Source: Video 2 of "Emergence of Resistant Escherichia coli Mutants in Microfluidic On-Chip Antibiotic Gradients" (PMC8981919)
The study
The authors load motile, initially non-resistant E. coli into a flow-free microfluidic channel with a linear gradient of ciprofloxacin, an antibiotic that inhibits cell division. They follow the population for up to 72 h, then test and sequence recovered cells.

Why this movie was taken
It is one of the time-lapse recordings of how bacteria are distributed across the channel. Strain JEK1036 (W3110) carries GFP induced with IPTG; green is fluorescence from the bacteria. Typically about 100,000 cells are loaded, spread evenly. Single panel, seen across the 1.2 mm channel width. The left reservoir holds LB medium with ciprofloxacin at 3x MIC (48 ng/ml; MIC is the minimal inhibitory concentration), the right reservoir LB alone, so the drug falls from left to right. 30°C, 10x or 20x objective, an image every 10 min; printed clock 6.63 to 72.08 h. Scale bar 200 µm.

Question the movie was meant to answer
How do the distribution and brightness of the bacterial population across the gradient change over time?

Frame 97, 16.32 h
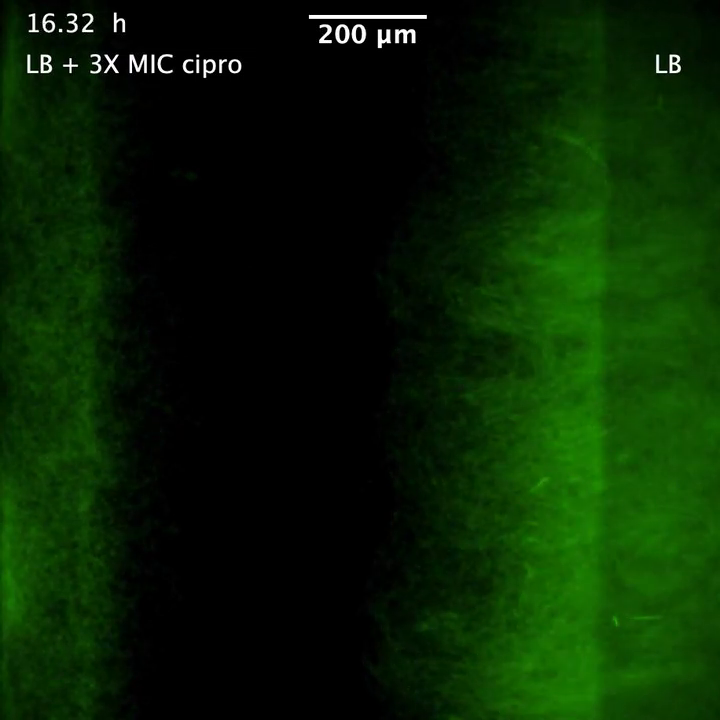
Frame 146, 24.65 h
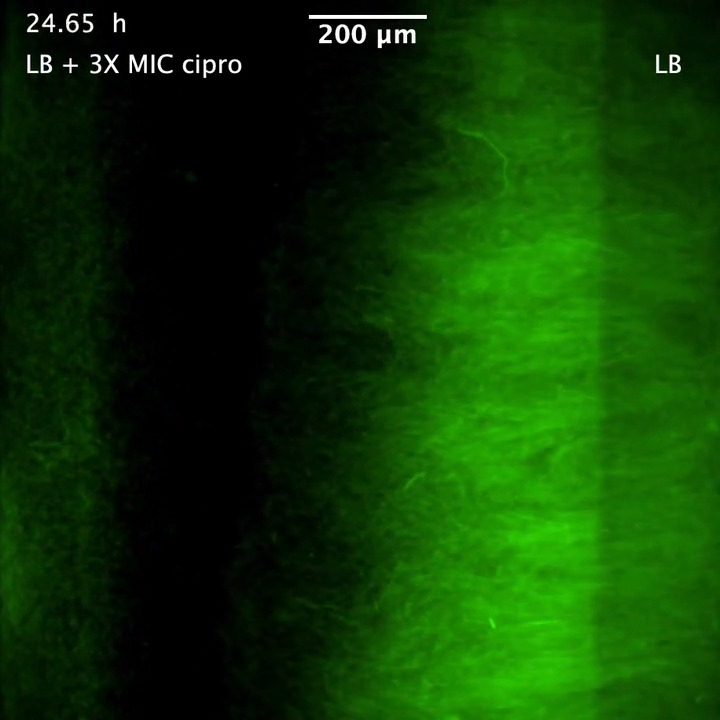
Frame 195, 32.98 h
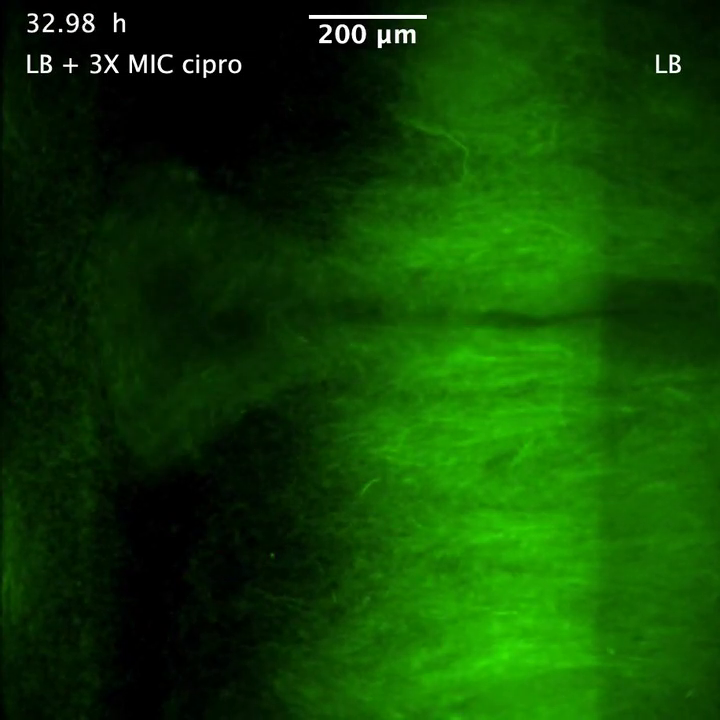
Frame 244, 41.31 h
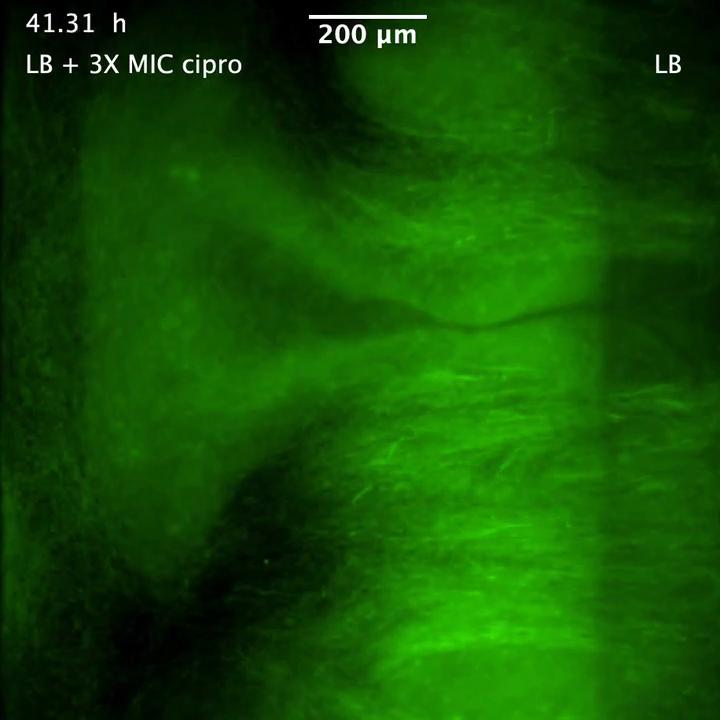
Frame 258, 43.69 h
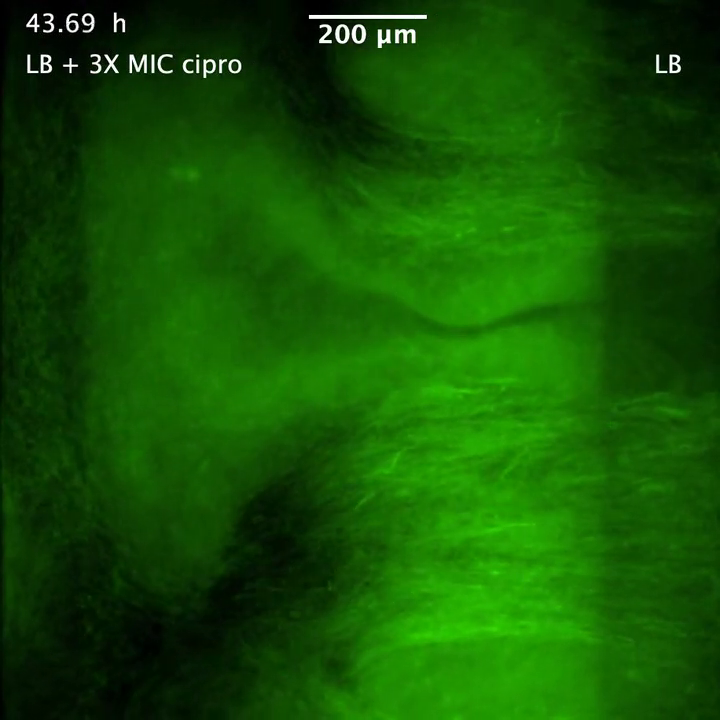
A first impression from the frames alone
The aligned filament mat splits along its grain and a thread-free population bursts through. Seen: a dim patch widens slowly in the LB-side band, then crosses the dense mat as a narrow lane parallel to the threads and fans out into a wide smooth lobe, moving fastest after clearing the dense threads. Threads on either side stay largely in place. Inference: this resembles splitting of a fibrous, aligned material or fingering of a more fluid mass into a stiffer one, driven by growth pressure behind it. If the lobe consists of short dividing cells, possible resistant descendants would be transported mechanically rather than by swimming or by growth at the front. Flow through a tear remains possible. Resistance is not shown.

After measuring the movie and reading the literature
A dim bacterial stream wedges apart a filament mat
In one recording of bacteria in an antibiotic gradient, a dim patch from the low-drug side crossed a mat of aligned bacterial threads while the threads on either side moved apart by about 50-60 µm, then spread on the high-drug side; the authors show this event but not the parting, and what drives it is untested.

What drives this event could not be tested: there are no tracers, single cells are not resolved, and an attempt to follow flow in the source patch failed. What follows is one event in one movie.

On the low-drug side the bacteria form a dense mat of threads running across the channel. From about frame 140 a dim patch appears in the band over the LB reservoir and widens to about 130 µm. It sends a narrow point into the mat, crosses it by about frame 176 and fans out into a lobe that reaches the drug-side boundary. The edge moves at 37 µm/h in the band, 94 and then about 170 µm/h in the mat, about 270 µm/h around the edge of the dense threads and 210 µm/h beyond.

The first reader thought the neighbouring threads stayed in place. They do not: between frames 158 and 184 they part by 50-61 µm at all five columns measured. Rows away from the lane, and the same rows earlier, do not. The lane is 53-70 µm wide where compared, close to the opening at two columns, but wider than it near x=450. The sideways motion dies out within about 200 px, and the lobe later pushes drug-side filaments ahead of it. I conclude that the mat was physically parted here, perhaps not through its full depth.

Growth behind the tip is the likeliest driver, by inference: onset is slow, and the authors find growth throughout a population that can expand only leftward. Flow is not excluded; around frame 259 the lobe suddenly retreats and threads buckle. Swimming may contribute, but the texture evidence is ambiguous. Nearly still texture in the patch counts against a simple bulk flow picture. Short cells, absence of threads and resistance are not shown. Whether the mat relaxed afterwards depends on the fit used.

The authors already show the event: Fig. 2B at 28-32 h, and Fig. 1E, with text on less bright, fast-growing subpopulations shooting through the established population. Their velocity maps end at 24 h, and the parting of the mat is not described in what I read. Related work covers invasion of aligned lanes and growth stress in chained bacteria; ten searches found no measured opening of a drug-induced filament mat. Movie 1 does not show it; a second finger in this movie crosses a smooth lobe, not the mat. This is a modest, measurable addition to a published observation.

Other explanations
1. Flow or leak through a tear. For: two streaks in the lane at roughly 30-55 px/frame, read by eye from the kymograph (5-9 µm/min); sudden lobe retreat and thread buckling at frames 258-261. Against: authors describe hindered, sessile expansion and slow onset over hours; no global jump when the lane opens. Main driver: 0.2. Not excluded.
2. Motile cells swimming through a weak seam. For: strain is motile; lobe texture decorrelates over 3 frames (0.46-0.82 against 0.95-0.99 in mat). Against: late lobe gives 0.85-0.95 and Video 1 once 0.75, so contrast matters; two-sided parting and pushed drug-side filaments need a force. Main driver: 0.15.
3. Growth at the front of a resistant clone. For: authors recover resistant mutants at 72 h; lobe brightens later (mean 37 to 60, frames 186-214). Against: lobe fills within about 2 h through a continuous lane. For the breakthrough itself: 0.1; as the later growth: open.
4. Material sliding over or under an intact mat. Against: parting at 5 of 5 columns. For partial: near-static texture in lane and lane wider than opening at x=450. Sole explanation: 0.08; partial-depth split: 0.3.
5. Imaging artefact. Against: control rows, earlier window and left-band reference. Under 0.02.

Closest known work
- PMC8981919 (source, opened): nearest. Same event, read as growth advantage. Left as new: threads part by 50-61 µm, opening close to lane width at two columns; drug-side filaments are pushed; speed profile through the mat.
- PMC13674858 (passages opened): simulated invasion of aligned cell lanes in microchannels by less elongated cells. Differs: simulation, single-cell invasions, no antibiotic, no wide opening of a mat.
- PMC6533293 (passages opened): growth stress, friction, buckling and edge lobes in chaining B. subtilis. Differs: no invading second population.
- PMC9273218 (abstract): swimmers in biofilm matrix. Differs: individual cells.
- PMC10718426 (abstract): 1D mechanical competition. Differs: model, no mat.

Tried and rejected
- Flow in the source patch and lane: texture moves only 0-3 px/frame while the lobe fills, so supply from behind was not measured.
- Release of push on the mat: near rows 0.26 px/frame against 0.52 predicted by plain decay, but far rows 0.38 against 0.48, and a decay-plus-offset fit predicts 1.14 and 0.90; the answer depends on the fit, so not claimed.
- Lobe area by threshold: contaminated by the brightening mat.
- 'Thread-free' by texture: patch not separable from its band.
- Texture change as proof of motility: late lobe 0.85-0.95, Video 1 once 0.75.
- Exact equality of opening and lane width: holds roughly at x=500 and 560, not near x=450.
- Fastest 'after clearing' the threads: it speeds up within the mat and peaks near its edge.

